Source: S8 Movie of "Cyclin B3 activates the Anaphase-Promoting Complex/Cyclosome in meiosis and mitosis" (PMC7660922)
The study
The authors use Drosophila eggs, syncytial embryos and cultured D-Mel cells to ask what Cyclin B3 (CycB3), an activating partner of the kinase Cdk1, does in meiosis and mitosis, and how it relates to the Anaphase-Promoting Complex/Cyclosome (APC/C), the ubiquitin ligase that triggers chromosome segregation.

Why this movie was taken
To follow CycB3 and an APC/C subunit, APC3, together in the same living cell through division. The cells are from a stable D-Mel line in which only a fraction of cells co-express detectable levels of both tagged proteins; no RNAi or drug treatment is stated. Three panels, left to right: CycB3-GFP (green), APC3-RFP (magenta), and the merge. There is no separate marker for DNA, nuclear envelope or spindle. Spinning-disk confocal; each frame is a projection of 3 planes in focus through the nucleus. The printed clock runs from 0 to 54 min over 19 frames, so about 3 min apart. Scale bar 10 µm.

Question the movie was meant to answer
Where are CycB3 and APC3 in the cell relative to each other, and does this change as the cell divides?

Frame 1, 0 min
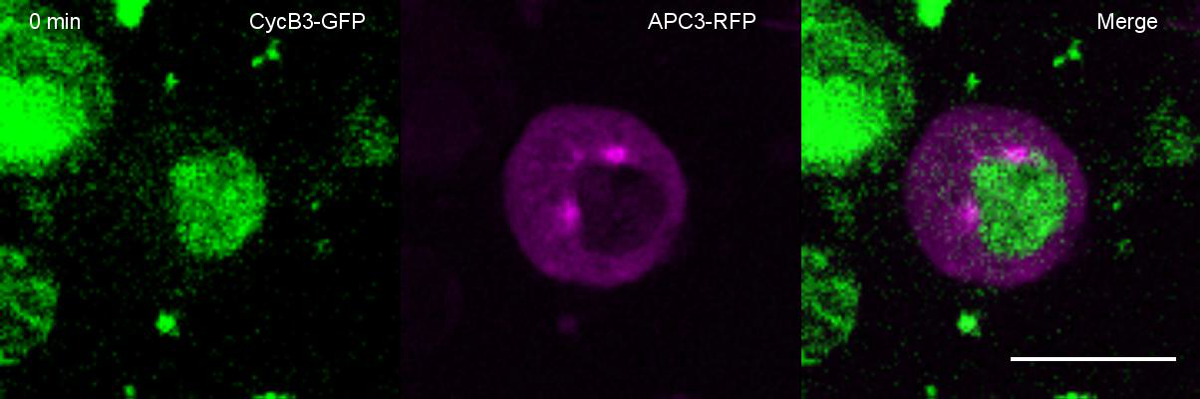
Cyclin B3 partners Cdk1, the kinase that drives cells into mitosis, while the APC/C, which contains APC3, later marks securin and mitotic cyclins for destruction so that chromatids separate and Cdk1 activity falls. Other work shows that Cdk1 phosphorylation of the APC/C helps its activator Cdc20 (Fizzy in flies) to bind, so a cyclin can be both regulator and substrate of this ligase. The movie asks when and where the two proteins could meet in one dividing D-Mel cell.

At this point the cell keeps them largely apart. CycB3 is concentrated in the nucleus with little in the cytoplasm, whereas APC3 fills the cytoplasm and is depleted from the nucleus, so the nuclear envelope is probably still a working barrier. APC3 also gathers in two bright foci beside the nucleus, probably separated centrosomes, although no centrosome marker confirms this; CycB3 shows no matching foci. Two separated foci, a rounded cell and abundant nuclear cyclin suggest late G2 or prophase, but without a DNA marker the stage is inferred. The neighbours well in view carry CycB3 at very different levels with almost no APC3-RFP, as expected from this line's patchy expression, so only the central cell can report on both proteins through a whole division.

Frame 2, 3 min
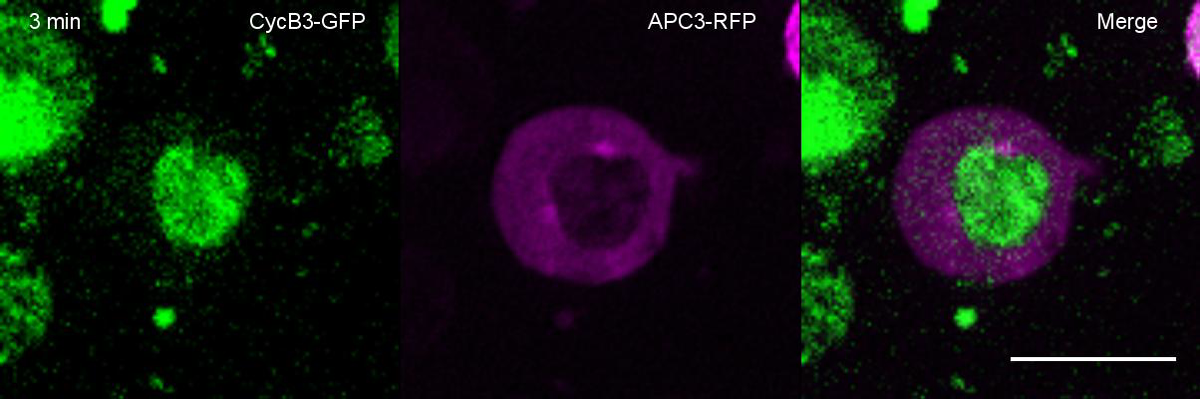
The cell still keeps the two proteins apart, so the nuclear barrier is probably intact and mitotic entry has not passed the point where CycB3 and the bulk of APC3 could mix. CycB3 remains concentrated in the nucleus, and APC3 remains cytoplasmic with a sharply bounded nuclear gap.

What has changed is the nucleus's outline: it now has a notch, and the remaining clear APC3 focus sits in it. If that focus is a centrosome, its microtubules and envelope-bound dynein may be pressing or pulling on the envelope, as happens in prophase in other animal cells; a simple fold in the nucleus would look similar. The second focus is much fainter, which could mean APC3 has left it, but it may equally have drifted out of the three imaged planes. The cell also extends a small APC3-filled protrusion, showing that its cortex is still active, which alone does not indicate stage.

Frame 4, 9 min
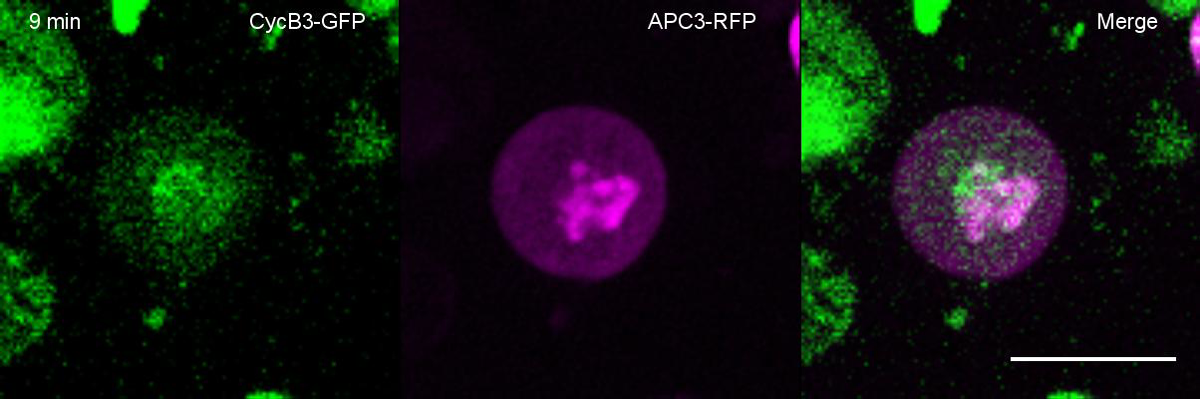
The nuclear barrier fails between 3 and 6 min, so the cell has probably passed from prophase into prometaphase, and CycB3 and APC3 can now mix. CycB3 spreads from the nucleus through the cytoplasm. That rise in cytoplasmic signal means dilution explains at least part of the nuclear loss, so it is not good evidence of destruction. APC3 fills its former nuclear gap.

APC3 then does more than equilibrate: faint patches at 6 min become a bright, lumpy mass by 9 min, more than twice the cytoplasmic level. The lumpy, branched shape resembles histone-marked chromosomes at this stage in another D-Mel cell of the study, so APC3 probably coats condensed chromosomes not yet aligned, but this cell has no DNA marker. In the study's embryos GFP-APC3 fills the region around mitotic chromosomes without picking them out as sharply, so binding of this strength may depend on cell type or expression.

CycB3 has not fully dispersed. At 6 min it is still concentrated over the former nucleus, including the APC3 patches; at 9 min it is about twice as concentrated in the middle of the cell as in the outer cytoplasm, overlapping the APC3 mass only partly and offset by about 1 µm. It may be held on chromosomes and a forming spindle pole, where CycB3-GFP gathers in another D-Mel cell, or within remnants of the envelope, since lamin there lingers for several minutes. The cell has also withdrawn its protrusion and become nearly spherical, consistent with mitotic rounding.

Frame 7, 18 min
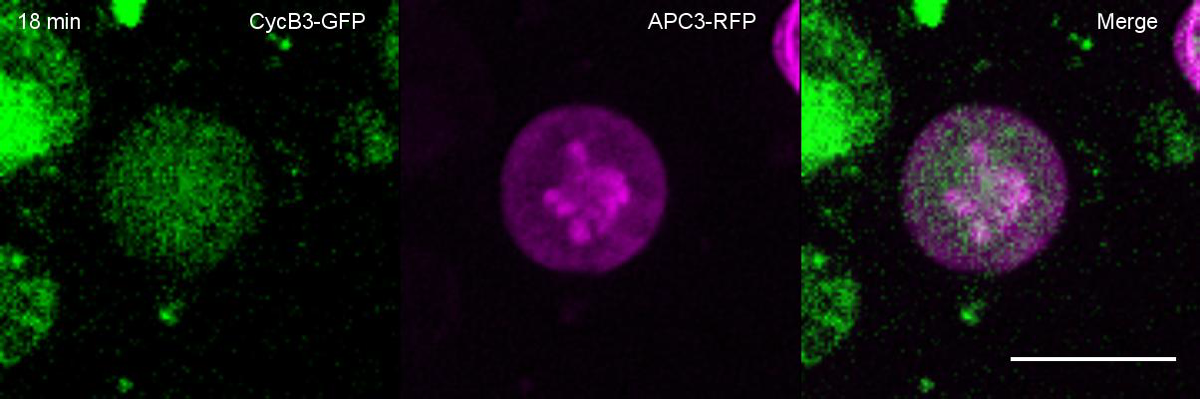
The cell stays in a prometaphase-like state. The bodies that carry APC3, probably condensed chromosomes, are being rearranged. The off-centre lump opens by 12 min into radiating arms, and by 15 to 18 min it is a looser rosette near the cell centre. Spindle microtubules capturing and moving chromosomes would do this, and a rosette could be a forming plate seen nearly end-on, though no spindle marker shows the axis. APC3 in these bodies now stands out less from the cytoplasm; some may have unbound, or the bodies may have spread beyond the three imaged planes.

CycB3 does not clearly follow APC3 into the rosette: its central enrichment fades and it becomes almost even through the cell, with at most a slight excess over the APC3 bodies. Its total in the imaged planes holds steady from 6 to 18 min, so there is no sign of wholesale destruction, and no separation is visible. The spindle checkpoint is probably still restraining the APC/C. In fly S2 cells, CycB3 that cannot be degraded stalls anaphase (PMC6706241), so its destruction matters mainly after chromatids separate.

A neighbour at the edge also carries strong APC3-RFP, but too little of it is in view to follow.

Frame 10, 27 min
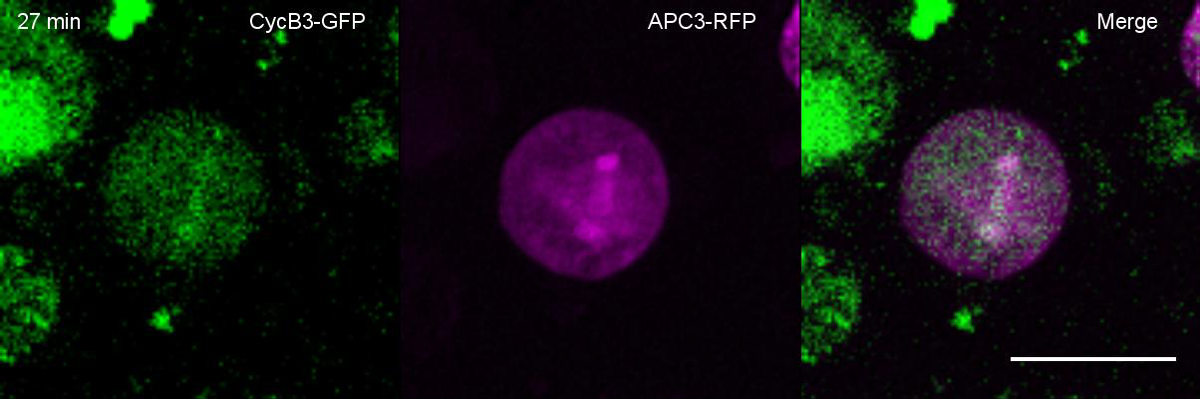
The cell is probably finishing chromosome congression and reaching metaphase. The APC3-bearing rosette draws together into a compact V by 24 min, and by 27 min APC3 lies along a narrow bar about 5.5 µm long, slightly off the cell's centre. Balanced microtubule pulls and motor forces would gather chromosomes into such a plate, seen edge-on; a plate already forming at 18 min could also have swung into this view as the spindle rotated. The bar's brighter ends may be thicker chromatin at the plate's rim, though without a spindle marker they could instead be poles. A diffuse APC3 haze beside the bar may be one half-spindle.

CycB3, nearly even until 24 min, now forms a streak along the same bar, about 40% above cytoplasm equally deep in the cell. Spillover of APC3 fluorescence is an unlikely explanation, because equally bright APC3 bodies at 24 min had almost no matching CycB3. Some CycB3 therefore probably shares the plate or its spindle with APC3, although co-residence does not show binding.

Most CycB3 persists and the bar has not split, so anaphase is not evident. The cell's average CycB3 is about a tenth lower than at 24 min while neighbours hold nearly steady. That could be the first loss as the checkpoint relaxes, but one small step may be only a focus shift.

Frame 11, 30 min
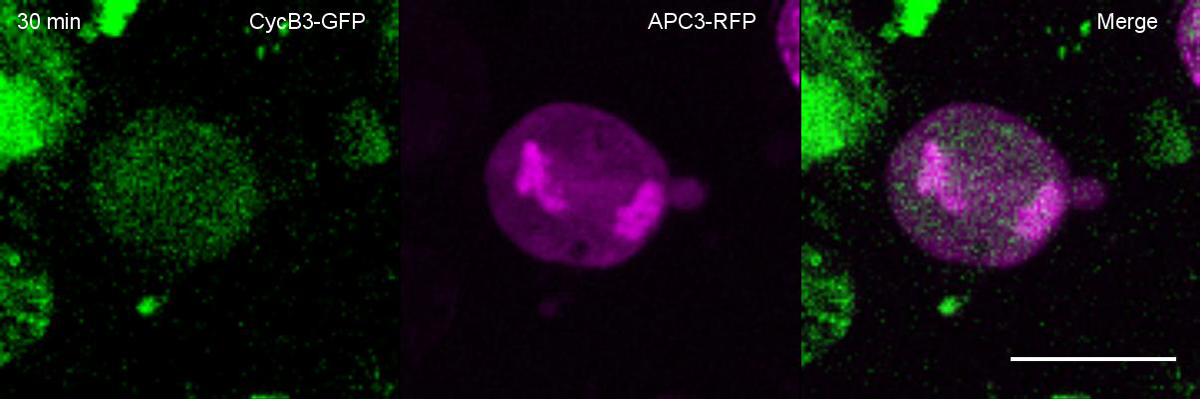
The cell enters anaphase between 27 and 30 min, so the APC/C has probably been released from checkpoint restraint, allowing securin loss and cohesin cleavage by separase. The single APC3 bar becomes two masses about 6 µm apart, a separation of at least 2 µm/min. They lie on either side of the bar's former position, along an axis roughly perpendicular to it. This supports a plate seen edge-on and argues against the bar's bright ends being poles. One mass trails an extension toward the midzone, as lagging chromosome arms would.

APC3 is now much brighter on the presumed chromatids, perhaps from renewed binding as Cdk1 activity falls, or simply from compaction and better focus. CycB3 is mostly diffuse, but it is still about a third more concentrated over both masses than in comparable cytoplasm. Some of that may be spillover from the bright APC3, so sharing of the chromatids is probable rather than certain. CycB3 has also dimmed, its cell average down by about a fifth in 3 min, more than in the neighbours and while APC3 rose. Its destruction has therefore probably begun around anaphase onset, yet most of it outlasts the start of separation.

The cell elongates slightly and extends an APC3-filled bleb beside one mass, probably reflecting polar cortex relaxation, which chromatin-associated phosphatase promotes in other fly cells.

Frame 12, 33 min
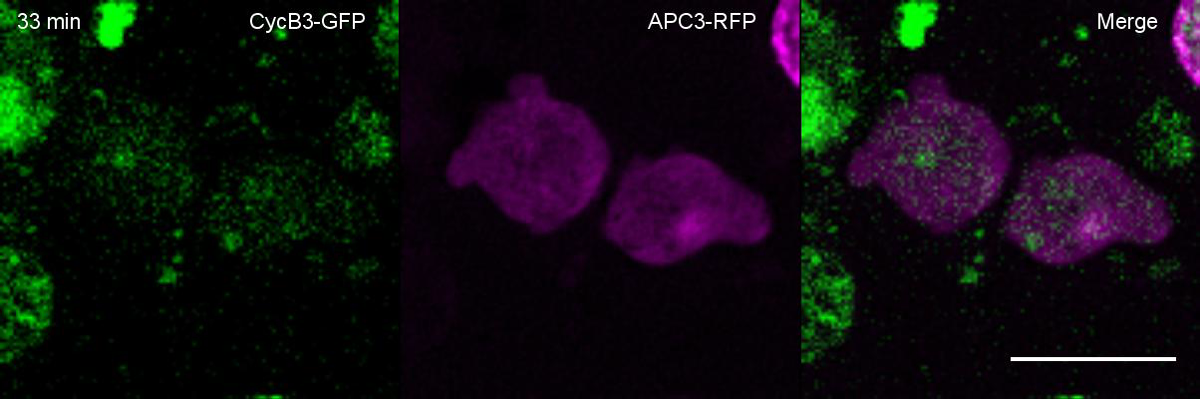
The cell has cleaved between its separated chromatid masses, passing from anaphase to late cytokinesis in about 3 min, faster than the 6 to 9 min or so another D-Mel cell of the study needs after wide chromatid separation. APC3 fills two daughters lying along the anaphase axis with a dark gap between them, so the contractile ring has probably closed almost fully; a thin bridge could remain outside the imaged planes. Both daughters bulge at their outer ends, suggesting that the polar cortex is still soft and yielding to pressure from furrowing.

APC3 loses its strong enrichment on the presumed chromatids. Only a blurred patch remains, in one daughter, perhaps residual chromatin or a centrosome. Release as Cdk1 activity falls would fit, and would weaken my earlier idea that falling Cdk1 promotes binding, but chromatin may also have left focus.

CycB3 falls by about 40% in 3 min, in both daughters, while APC3 falls much less. Two neighbours hold their brightness, which argues against bleaching; the brightest one dims as it draws partly out of view, so a local shift in position or focus may contribute. APC/C-driven destruction is the likely main cause. The remaining CycB3 is diffuse apart from one small speck in an APC3-poor spot, with no clear nuclear accumulation.

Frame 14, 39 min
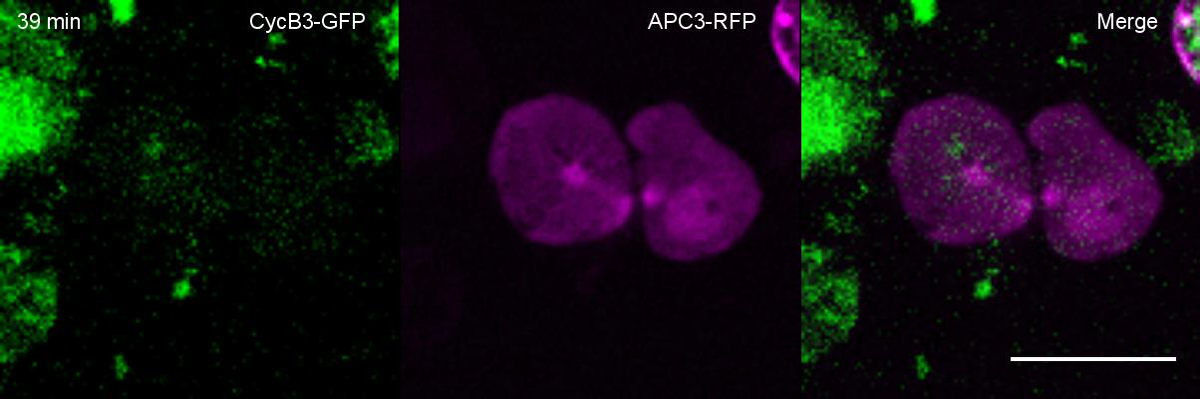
The daughters are leaving mitosis but are probably still joined by a midbody. By 36 min APC3 forms two bright foci facing each other across the dark gap, which would fit the microtubule bundles flanking a midbody; both fade by 39 min, perhaps as the bundles thin or shift out of focus. In one daughter APC3 also gathers in a central focus with fine rays, probably a centrosome and its aster, and by 39 min a streak links it toward the gap. The other daughter shows a rounded, mildly APC3-rich region with a dark spot, perhaps a reforming nucleus with a nucleolus. If so, APC3 has not yet been excluded as it was before mitosis.

CycB3 falls close to background in both daughters while APC3 persists and neighbours stay bright, which strengthens the case for selective destruction over focus loss.

The polar bulges retract by 36 min, so the cortex is regaining tension; one daughter then extends a new lobe beside its sister.

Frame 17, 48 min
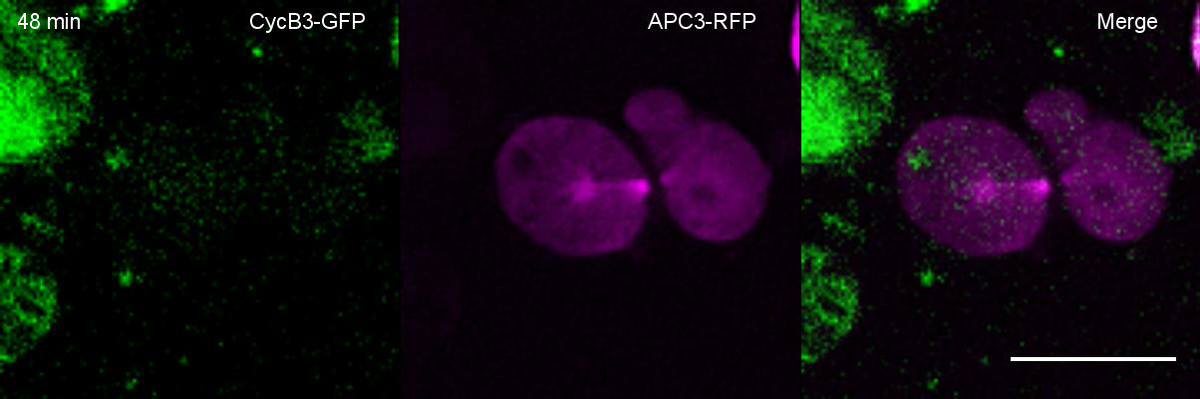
The daughters are still completing division: cleavage is over but abscission probably is not. In one daughter, APC3 draws into a sharp streak from the presumed centrosome to a focus at the midbody side, which brightens markedly by 45 to 48 min. The sister's facing focus shrinks to a small pointed tip. A microtubule bundle anchored at the midbody would give this geometry, with APC3 on or along it, though no tubulin marker confirms this. The rebrightening makes the earlier dimming more likely a shift in focus or packing than bundle loss.

The other daughter's lobe looks detached at 42 and 45 min but joins the cell by a neck at 48 min, so it is probably a bleb whose neck left the imaged planes. Its cortex remains active. The APC3 enrichment around the dark spot, in the presumed nucleus, weakens by 48 min but does not disappear, and no exclusion returns.

CycB3 stays near background and level from 42 to 48 min, without nuclear recovery while neighbours remain bright, so new synthesis has not visibly outpaced destruction, consistent with persistent APC/C activity in early G1.

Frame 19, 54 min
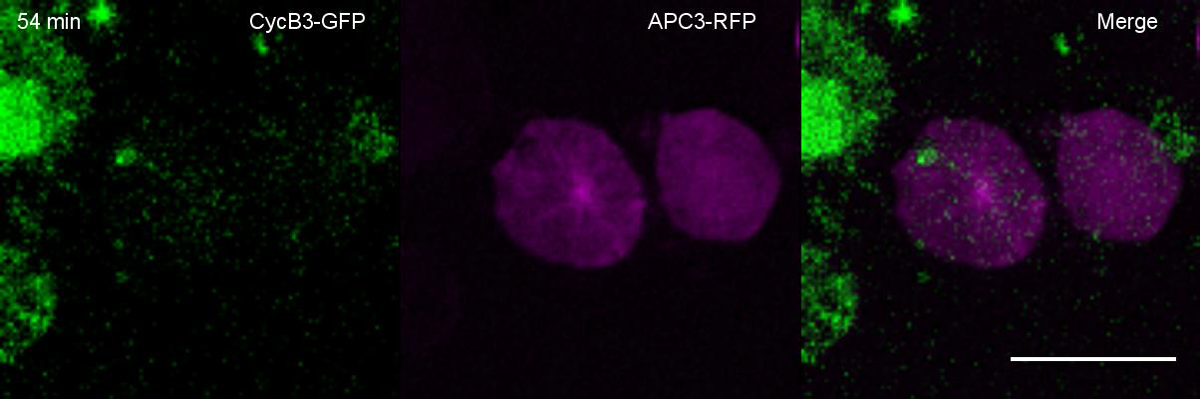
The daughters are probably dismantling the microtubule bundle at their shared midbody and rebuilding an interphase array. In one daughter, the APC3 focus facing the sister fades by 51 min and is almost gone by 54 min, while fine rays now spread in all directions from the presumed centrosome. APC3 therefore seems to follow microtubules or lie among them, though rotation out of focus could also hide the bundle. Loss of the focus would fit progress toward abscission, but does not show the cells have separated.

The sister draws its lobe back in by 51 min, shifts and rounds up, consistent with a bleb retracting as the cortex tightens. Its APC3 is nearly uniform, without the nuclear gap seen before mitosis.

CycB3 stays near background in both daughters, so reaccumulation is not yet visible. The one bright speck lies in an APC3-poor spot near a daughter's edge, more likely an autofluorescent vesicle than nuclear cyclin.

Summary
Cyclin B3 activates Cdk1, and the APC/C both triggers chromatid separation and marks mitotic cyclins for destruction. Before mitosis (0 to 3 min), the cell holds CycB3 in the nucleus and most APC3 in the cytoplasm. Between 3 and 6 min the nuclear barrier fails: CycB3 spreads outward, while APC3 enters and, by 9 min, concentrates on lumpy bodies, probably condensed chromosomes. These rearrange into a rosette by 15 to 18 min and a narrow plate-like bar by 27 min. CycB3 becomes nearly even and its total holds through 24 min, consistent with checkpoint restraint of the APC/C; at 27 min it also marks the bar.

By 30 min the bar has split into two APC3-rich masses, marking anaphase, while about three quarters of the 24 min CycB3 is still present. The cell has cleaved by 33 min, when less than half remains; about a quarter is left at 39 min and a fifth from 42 min. APC3 persists, so selective cyclin destruction is likely, beginning around anaphase onset. From 36 to 54 min the daughters show midbody-side APC3 foci, which fade, and one builds a radial array around a presumed centrosome. CycB3 does not visibly recover.

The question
The movie answers this partly. It clearly shows that location changes with division: the two proteins are largely separate at 0 to 3 min, then share the cell volume from 6 min. At 9 min CycB3's central enrichment only partly overlaps the APC3-rich bodies, and from 15 to 24 min it barely follows them. At 27 min CycB3 is about 40% higher along the APC3 bar than in comparable cytoplasm, and at 30 min about a third higher over the separating masses, so the two probably share the plate and early anaphase chromatids. By 39 min little CycB3 remains to compare.

Co-residence does not show binding, activation or ubiquitination. One cell, no DNA or spindle marker, noisy CycB3 signal, possible slight spillover of APC3 fluorescence and 3 min sampling limit the conclusion, as does possible mislocalisation of the tagged proteins.

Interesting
APC3 concentrates on presumed chromosomes soon after barrier failure, stands out less by 15 to 18 min, and is bright again at 30 min before losing enrichment by 33 min. This could mean phase-dependent chromatin binding. I am fairly sure of the enrichment, less of its cycling, because compaction and focus also change. Full z-stacks with a histone marker and FRAP would test it.

APC3 also marks paired perinuclear foci at 0 min, midbody-side foci from 36 min and fine rays in one daughter. It may associate with microtubules or centrosomes, perhaps allowing local ubiquitination. Confidence is moderate; tubulin and centrosome markers, brief microtubule depolymerisation and endogenously tagged APC3 would help.

The daughters lack a clear APC3-free nuclear gap at 54 min, about 20 min after cleavage. Nuclear exclusion may be restored late, perhaps letting the APC/C act inside early G1 nuclei. Confidence is low, since the nuclei may be out of focus; longer imaging with envelope and nuclear-import markers would decide.

